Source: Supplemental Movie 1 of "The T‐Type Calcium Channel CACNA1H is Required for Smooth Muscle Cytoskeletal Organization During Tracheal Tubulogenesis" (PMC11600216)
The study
The authors study how the trachea and its smooth muscle form in mouse embryos. They work with mice from an ENU mutagenesis screen that carry a point mutation in Cacna1h (c.4306T>C, p.Ser1436Pro), a gene encoding a T-type voltage-gated calcium channel, and compare them with wild type.

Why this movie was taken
It is part of the tests of smooth muscle behaviour. Tracheae were isolated at embryonic day 13.5, kept in PBS and filmed from the dorsal side on a Zeiss LSM 800 inverted confocal microscope. The methods give one image per second for 10 min; how much of this the file shows is not stated. The image is greyscale and looks like transmitted light; no fluorescent marker is mentioned. One horizontal strip is shown at a time: the file opens with a trachea labelled WT and ends with one labelled Cacna1h T4306C/T4306C (homozygous mutant). No clock or scale bar is visible in the first and last frames.

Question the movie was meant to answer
Does the isolated trachea show spontaneous contractions at this stage, and how do wild type and mutant compare?

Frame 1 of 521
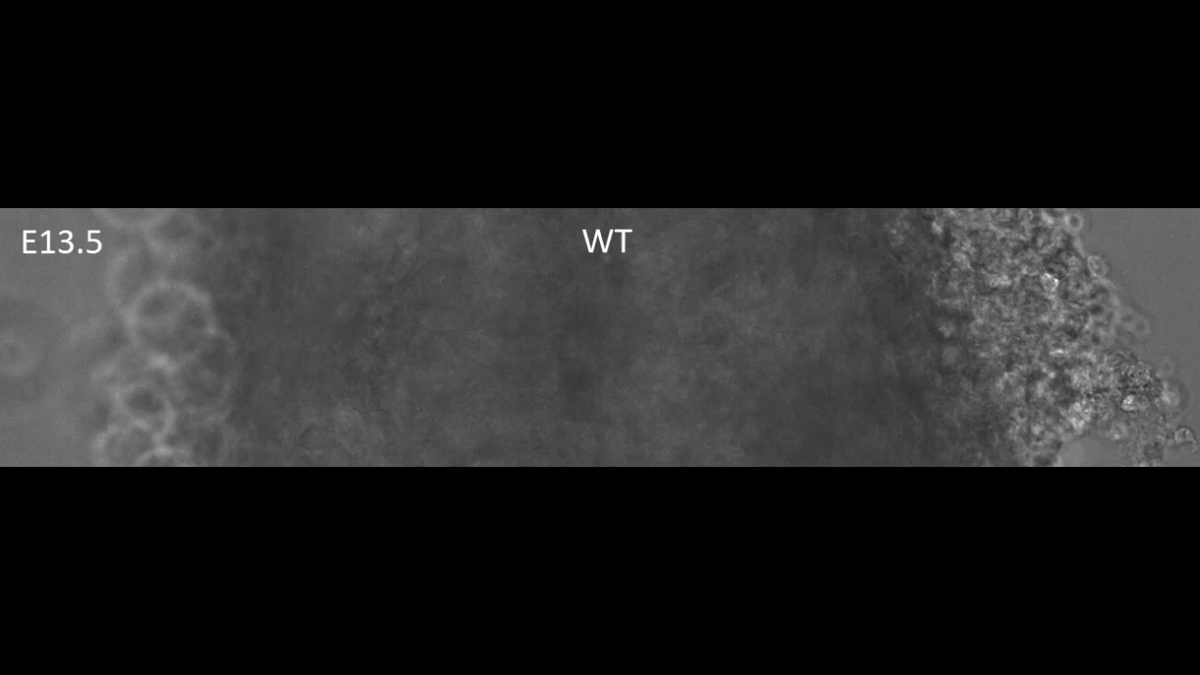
This is a wild-type mouse trachea at embryonic day 13.5, isolated and viewed from its dorsal side, where the trachealis muscle forms. From other work, young smooth muscle cells here lie mostly across the tube, outside the epithelium, while mesenchyme on the ventral and lateral sides condenses toward cartilage. When such a cell depolarises, calcium enters through voltage-gated channels, calmodulin activates myosin light-chain kinase, and phosphorylated myosin pulls on actin. Because the cells run across the tube, their shortening should narrow it. Embryonic airway muscle can do this rhythmically without nerve input. T-type channels such as Cacna1h open at small depolarisations, so they could help start each cycle; the mutant comparison tests whether altering this channel changes the activity.

For now the wall is a thick, continuous tissue that transmits little light, and individual muscle cells cannot be resolved. Its long axis probably runs across the strip's short dimension, because both lateral margins are visible. Rounded cells fringe these margins, probably loosened outer mesenchyme or cells damaged in dissection; the blurred ones lie at another focal depth. One frame cannot distinguish relaxed from contracted muscle. The useful evidence will be repeated, coordinated inward movement of the margins and wall, as opposed to drift of the whole explant.

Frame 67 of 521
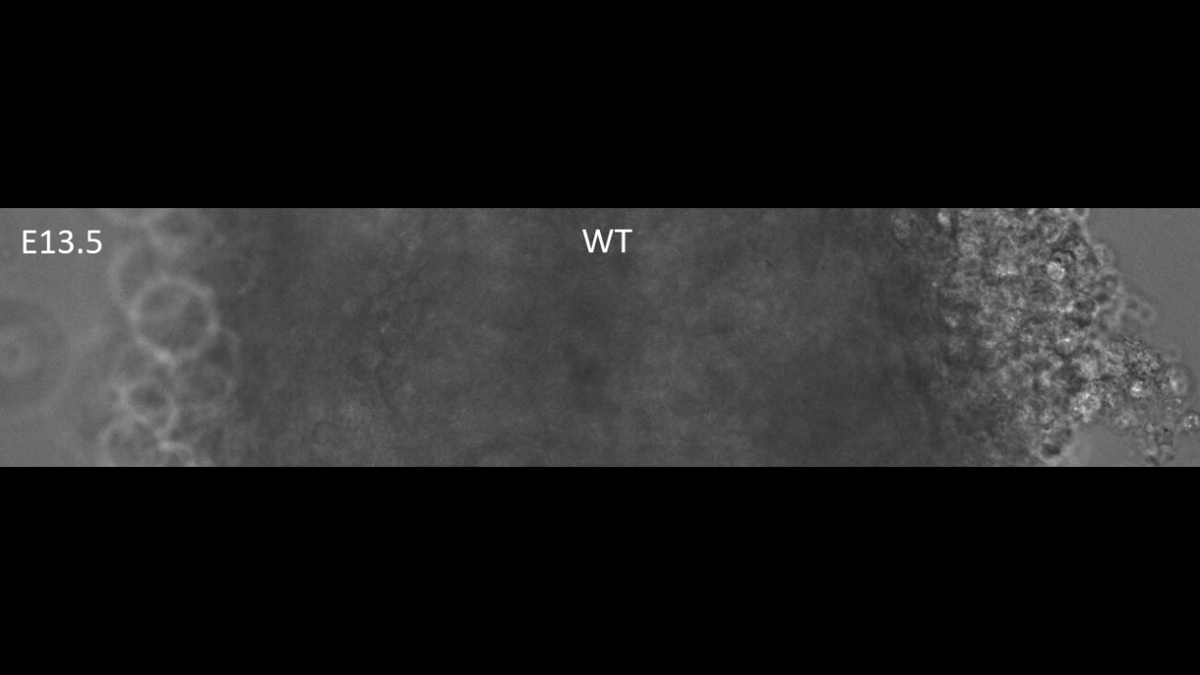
The wild-type trachea shows no contraction over this interval. Trachealis shortening should draw both sides inward together and then let them recoil, but the margins keep their distance to within about 0.5%, and the wall between them does not compress. Instead the whole explant slides slowly along its own length, the wall and the granular outer cells about twice as far as the rounded cells on the opposite flank, and the granular cells also edge slightly outward. This shared, mostly one-way movement is not the inward pull expected of the muscle. It more likely reflects settling or tilting of the explant in the dish.

The muscle is therefore quiet, or active too weakly to deform this thick wall. No twitch interrupts the stillness in any recorded image, although one shorter than the gap between images could be missed, and a quiet stretch does not establish inactivity. Plain PBS usually contains little or no calcium, which would also limit calcium entry in either genotype.

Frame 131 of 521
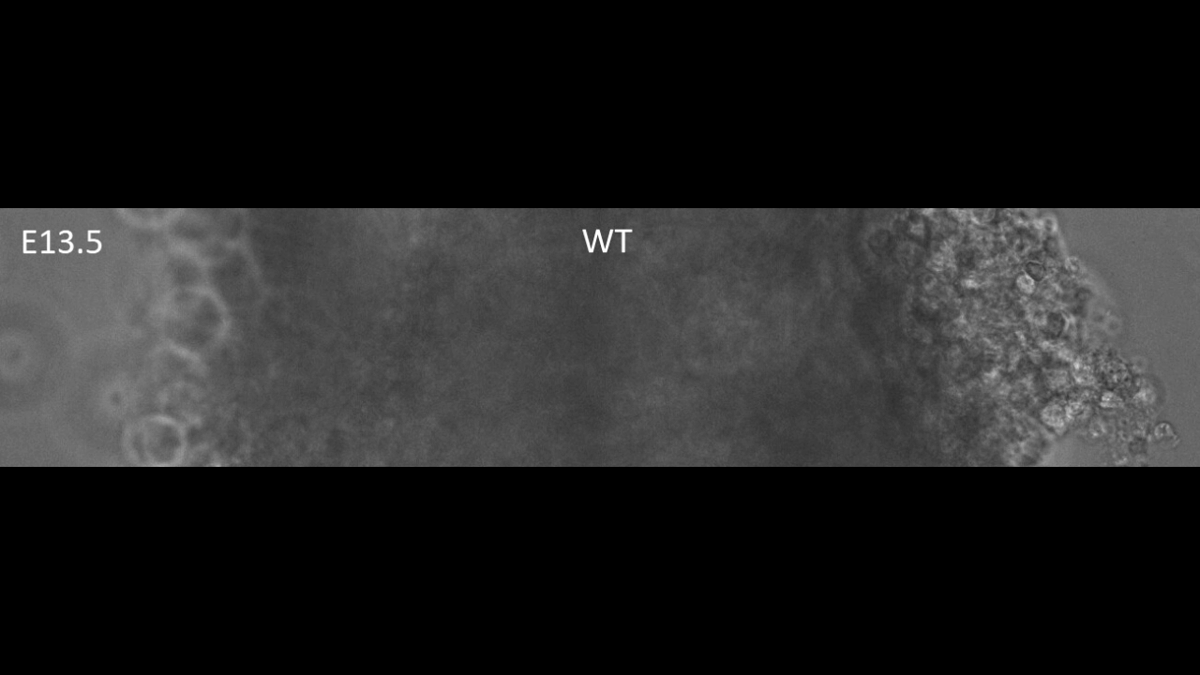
The wild-type trachea now contracts, and the trachealis is the likely cause. Until about frame 97 both flanks only drift the same way; then the granular flank reverses, the rounded cells speed up, and the two move inward together, leaving landmark cells on opposite margins roughly 6% closer. The wall tissue between them is drawn together even more, most strongly near the middle of the tube, by something like 15% although changing focus makes that figure approximate. Drift or rolling would carry the tissue mainly one way, so convergence from both sides on the midline fits transverse muscle cells shortening and pulling the wall and attached outer cells with them. The outer cells also slide a little along the tube, so some tilting or bulging contributes.

Most of the stroke is completed within about four successive images and then slows without recoil, as when smooth muscle shortens and then holds force with slowly cycling myosin. Many cells probably act together, perhaps electrically coupled, although calcium and voltage are not visible here. Airway muscle waves in fetal lung are reported to need both intracellular and extracellular calcium (PMC3840017), so stores or residual tissue calcium may sustain this in PBS. The earlier quiet may have been a pause between contractions; relaxation followed by another narrowing would show rhythm.

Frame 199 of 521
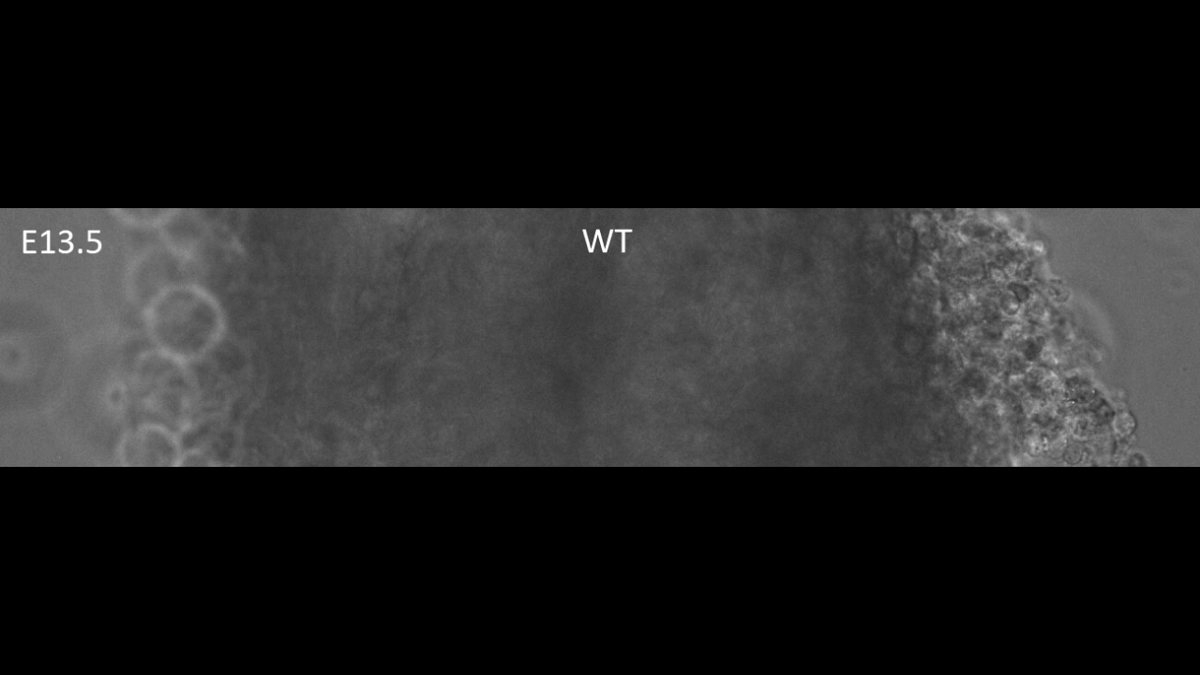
The wild-type trachea reaches its narrowest near frame 170 and then begins to relax. Up to that point landmark cells on opposite margins draw a further 3% or so together, more slowly than in the main stroke; the granular flank supplies most of this, sliding inward and just as far along the tube. The rounded cells opposite then recoil outward first, while the granular cells are still being pulled inward until about frame 187. Only after that do both flanks move apart, so the margins end the interval a little over 1% wider than at the peak, and the compressed wall between them spreads again as well. The rounded cells change focus at the same time, so rolling or bulging of the explant contributes.

A quick shortening, a slow further pull and then a gradual release fit smooth muscle, and the staggered recoil suggests that tension does not fall everywhere at once, or that one flank is freer to move. Probably cytosolic calcium falls as pumps return it to stores or out of the cell, myosin phosphatase removes phosphate from myosin light chains, and the stretched wall springs back. Fuller widening, then renewed narrowing, would establish a spontaneous rhythm.

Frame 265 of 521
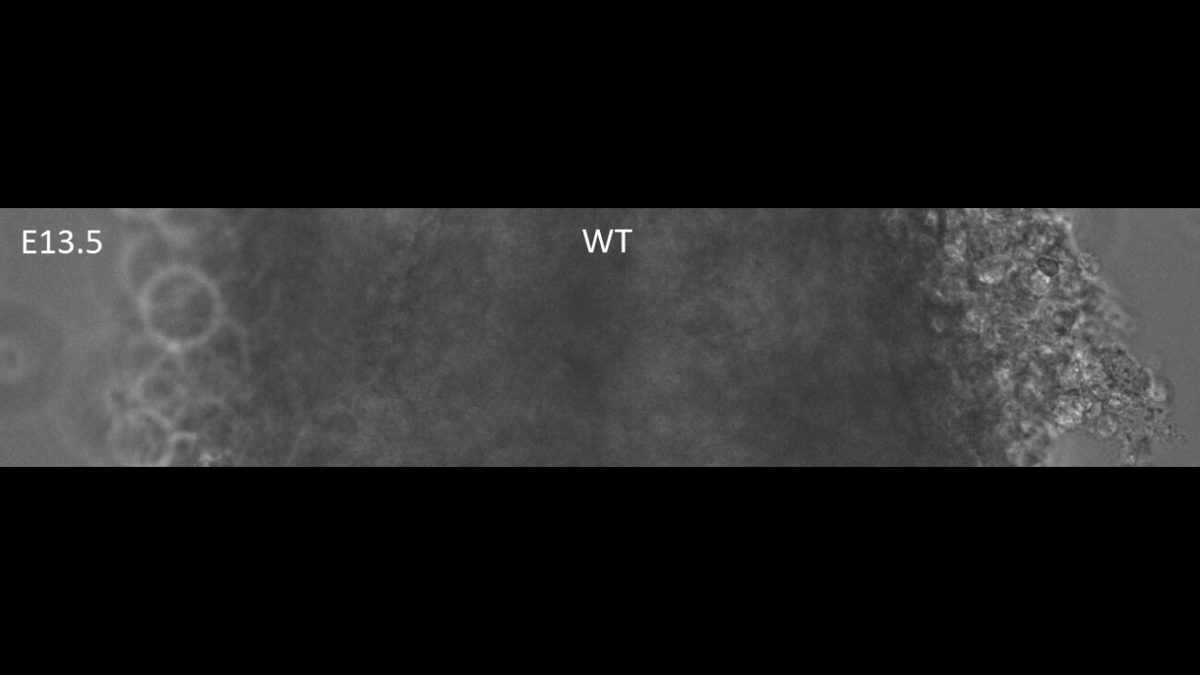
The wild-type trachea now relaxes, continuing the recoil that had begun. Cells on both flanks move outward from the start of the interval, and landmark cells on opposite margins end roughly 4% farther apart. The widening is fastest early, then slows steadily, as expected when muscle tension falls and a stretched, viscous wall springs back toward its resting shape. Probably myosin light chains are being dephosphorylated as calcium falls, so fewer cross-bridges hold the wall.

The recoil is lopsided: the granular outer cells supply most of it, while the rounded cells opposite, which had already sprung back, move outward only slightly. Cells on both sides also shift the same way along the tube, and many change focus, so part of the motion is rolling or lengthwise displacement of the explant, perhaps driven by the muscle itself.

The recovery is incomplete: the margins remain about 3% closer than before the contraction, so some tone, or slow viscous recovery of the wall, persists. Narrowing followed by widening makes one slow contraction cycle likely, without any evident added stimulus. A second narrowing is needed to show rhythm.

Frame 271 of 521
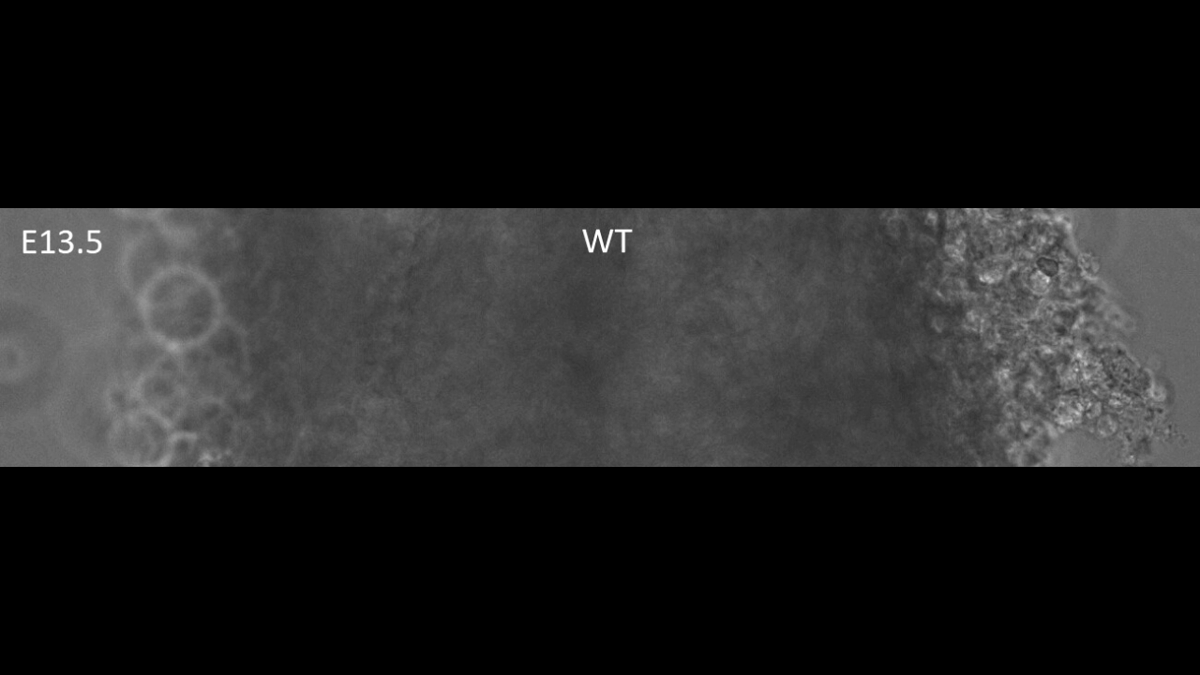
The wild-type trachea cannot be judged further here, because the record holds one and the same image across these frames. The unchanged margins and wall therefore say nothing about whether the muscle is resting, still relaxing or about to contract again.

The state on view is the end of the slowing recoil. The margins had widened ever more slowly and stood about 3% closer together than before the contraction, so muscle tension has probably fallen most of the way to rest, with the remainder held by residual tone or by a wall that recovers slowly. The wild-type record so far supports one contraction and a partial relaxation, with some rolling of the explant mixed in, but not yet a repeating rhythm.

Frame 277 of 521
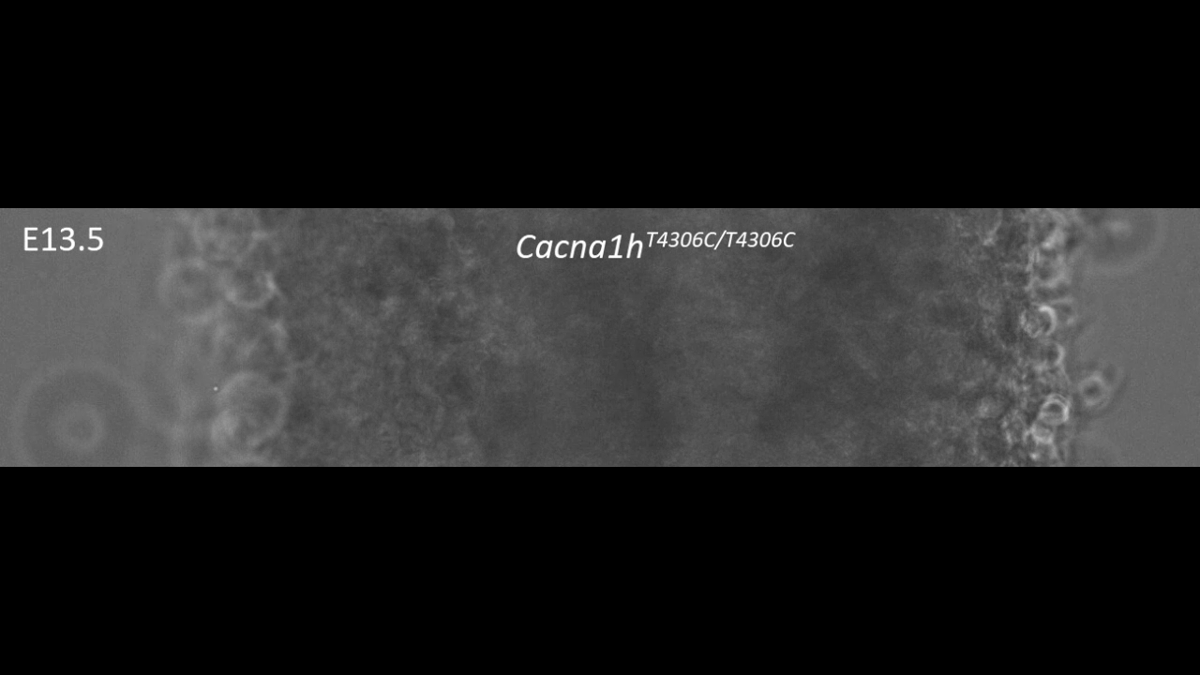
The record passes here from wild type to a different animal, a homozygous Cacna1h mutant trachea at the same stage, so the altered outline is not a contraction. The wild-type segment ends with one slow narrowing and relaxation and no second cycle, so a repeating rhythm remains unproven.

The mutant also has a thick, continuous wall with rounded cells along both flanks, but lacks the large granular mass of outer cells. Its margins hold still over the first frames, too briefly to tell resting muscle from muscle holding tone. Without a scale bar or matched level along the tube, width cannot be compared either.

Replacing serine with proline can kink a protein helix, so the mutation probably disturbs channel folding or gating; the direction is unknown from these images. If T-type current helps start contraction, opposed inward movement should be weaker, rarer or absent. L-type channels or calcium stores could still support it.

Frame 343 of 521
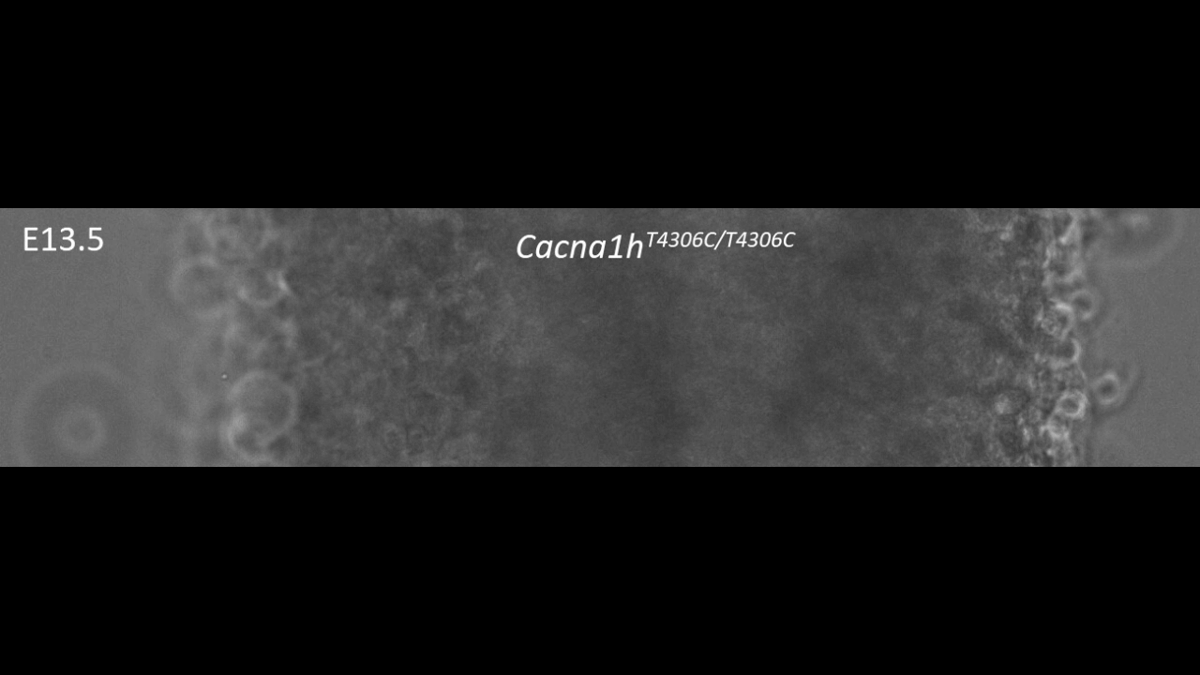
The mutant trachea shows no contraction over this interval; if anything it relaxes slightly. Rounded cells on both flanks creep the same way, one flank leading and travelling farther, so landmark cells on opposite margins end only about 1% farther apart. Shortening trachealis should pull the flanks toward each other, so most of this movement is sliding or rolling of the explant, and some marginal cells also come into sharper focus.

The creep is not purely rigid, however. The wall between the midline and the leading flank stretches by a few per cent, the leading flank moves fastest at the start and then slows, and the width levels off by about frame 330. A decelerating widening is what the tail of an earlier contraction would look like, so the recording may open with muscle tone still falling; a cylinder turning in the dish could give a similar pattern.

The muscle may otherwise be quiet, perhaps because altered T-type current fails to bring cells to threshold. However, the wild-type trachea was also quiet for a similar stretch before narrowing, so this cannot yet be called a mutant defect. Calcium-poor PBS or weaker tissue health could produce the same quiet.

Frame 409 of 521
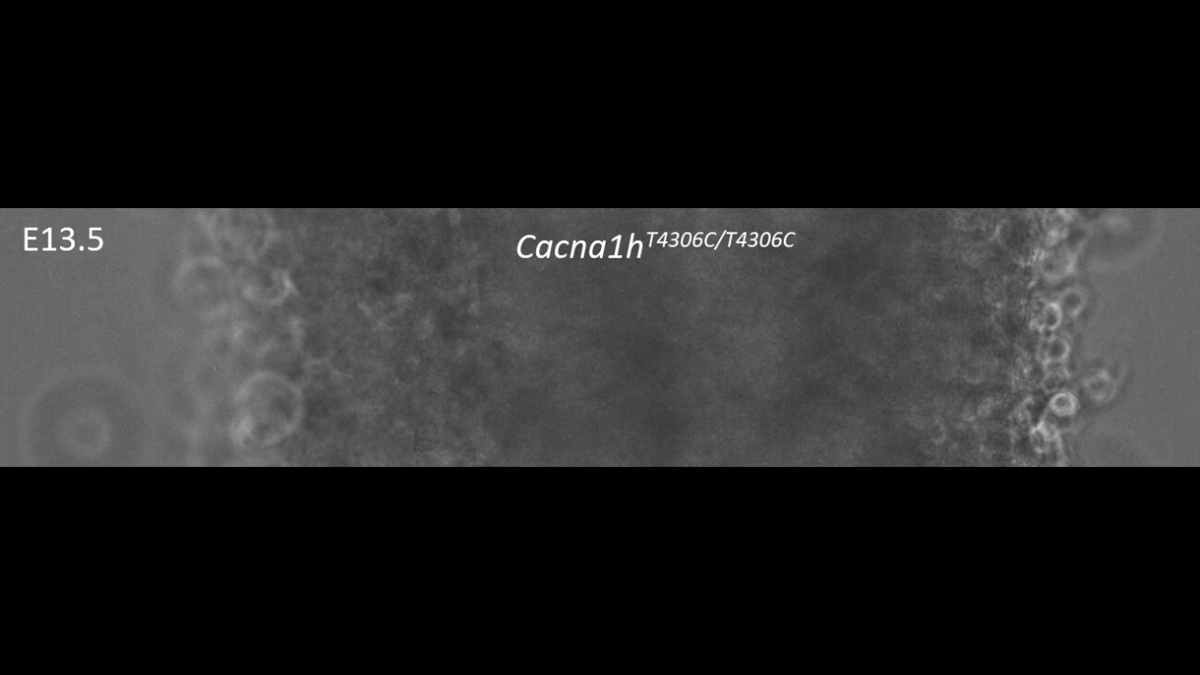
The mutant trachea now probably contracts weakly. Early on, cells on one flank still edge inward while those opposite hold still; then these opposite cells reverse and move inward, fastest between about frames 385 and 403, leaving landmark cells across the tube roughly 2% closer. The stroke is already slowing by the end of the interval, with no recoil yet. This is the direction expected when transverse trachealis cells shorten.

The pull is lopsided, since the first flank barely moves during the stroke. The wall itself shows more: tissue between the midline and the moving flank is drawn together by several per cent, in much the same middle region where the wild-type wall compressed, while the other half of the wall stays put. Simple sliding would not compress the wall in this way, although the moving cells change focus, so some rolling remains possible.

Narrowing of any size argues against the mutation simply silencing the muscle. Altered Cacna1h channels may still pass enough current, or other calcium routes may suffice; L-type channels are expressed in developing mouse airway muscle, and nifedipine is reported to stop its peristalsis (PMC3840017). The stroke is about a quarter as deep as in wild type.

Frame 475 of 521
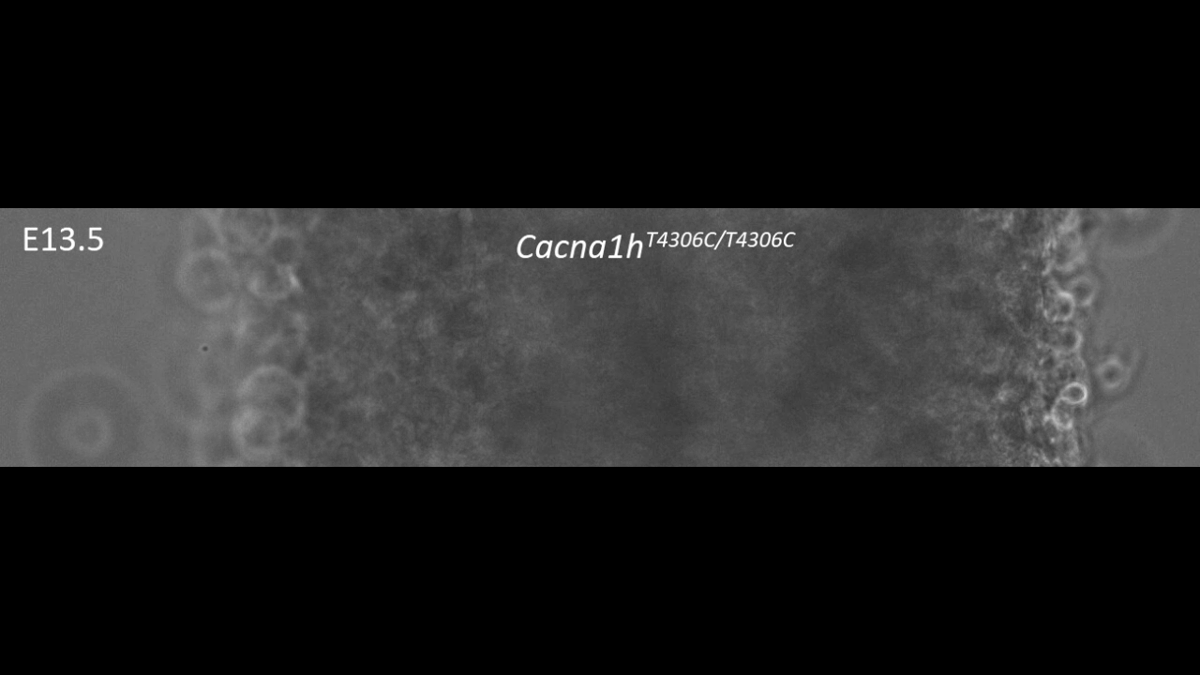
The mutant trachea probably relaxes from its weak contraction, with some rolling mixed in. After a brief hold, the flank that had been pulled inward reverses and moves outward, quickly at first and then more slowly, and landmark cells across the tube end about 1% farther apart. The region of wall that had been compressed, between the midline and this flank, re-expands by nearly as much as it had shortened. A slowing return of the same tissue fits recoil of the wall as myosin cross-bridges detach.

The opposite flank behaves less simply: it edges inward until about frame 439 and then slightly outward, so the two sides separate together only in the later part. Cells also slide along the tube, most clearly on the recoiling flank, so the explant turns or shifts as well, perhaps because uneven trachealis shortening drives it.

Narrowing followed by return makes one small contraction cycle more likely than rolling alone. It took a number of images similar to that in wild type but was far shallower and came mainly from one flank. The mutant therefore shows weaker activity so far, but one explant of each genotype cannot tie that to Cacna1h.

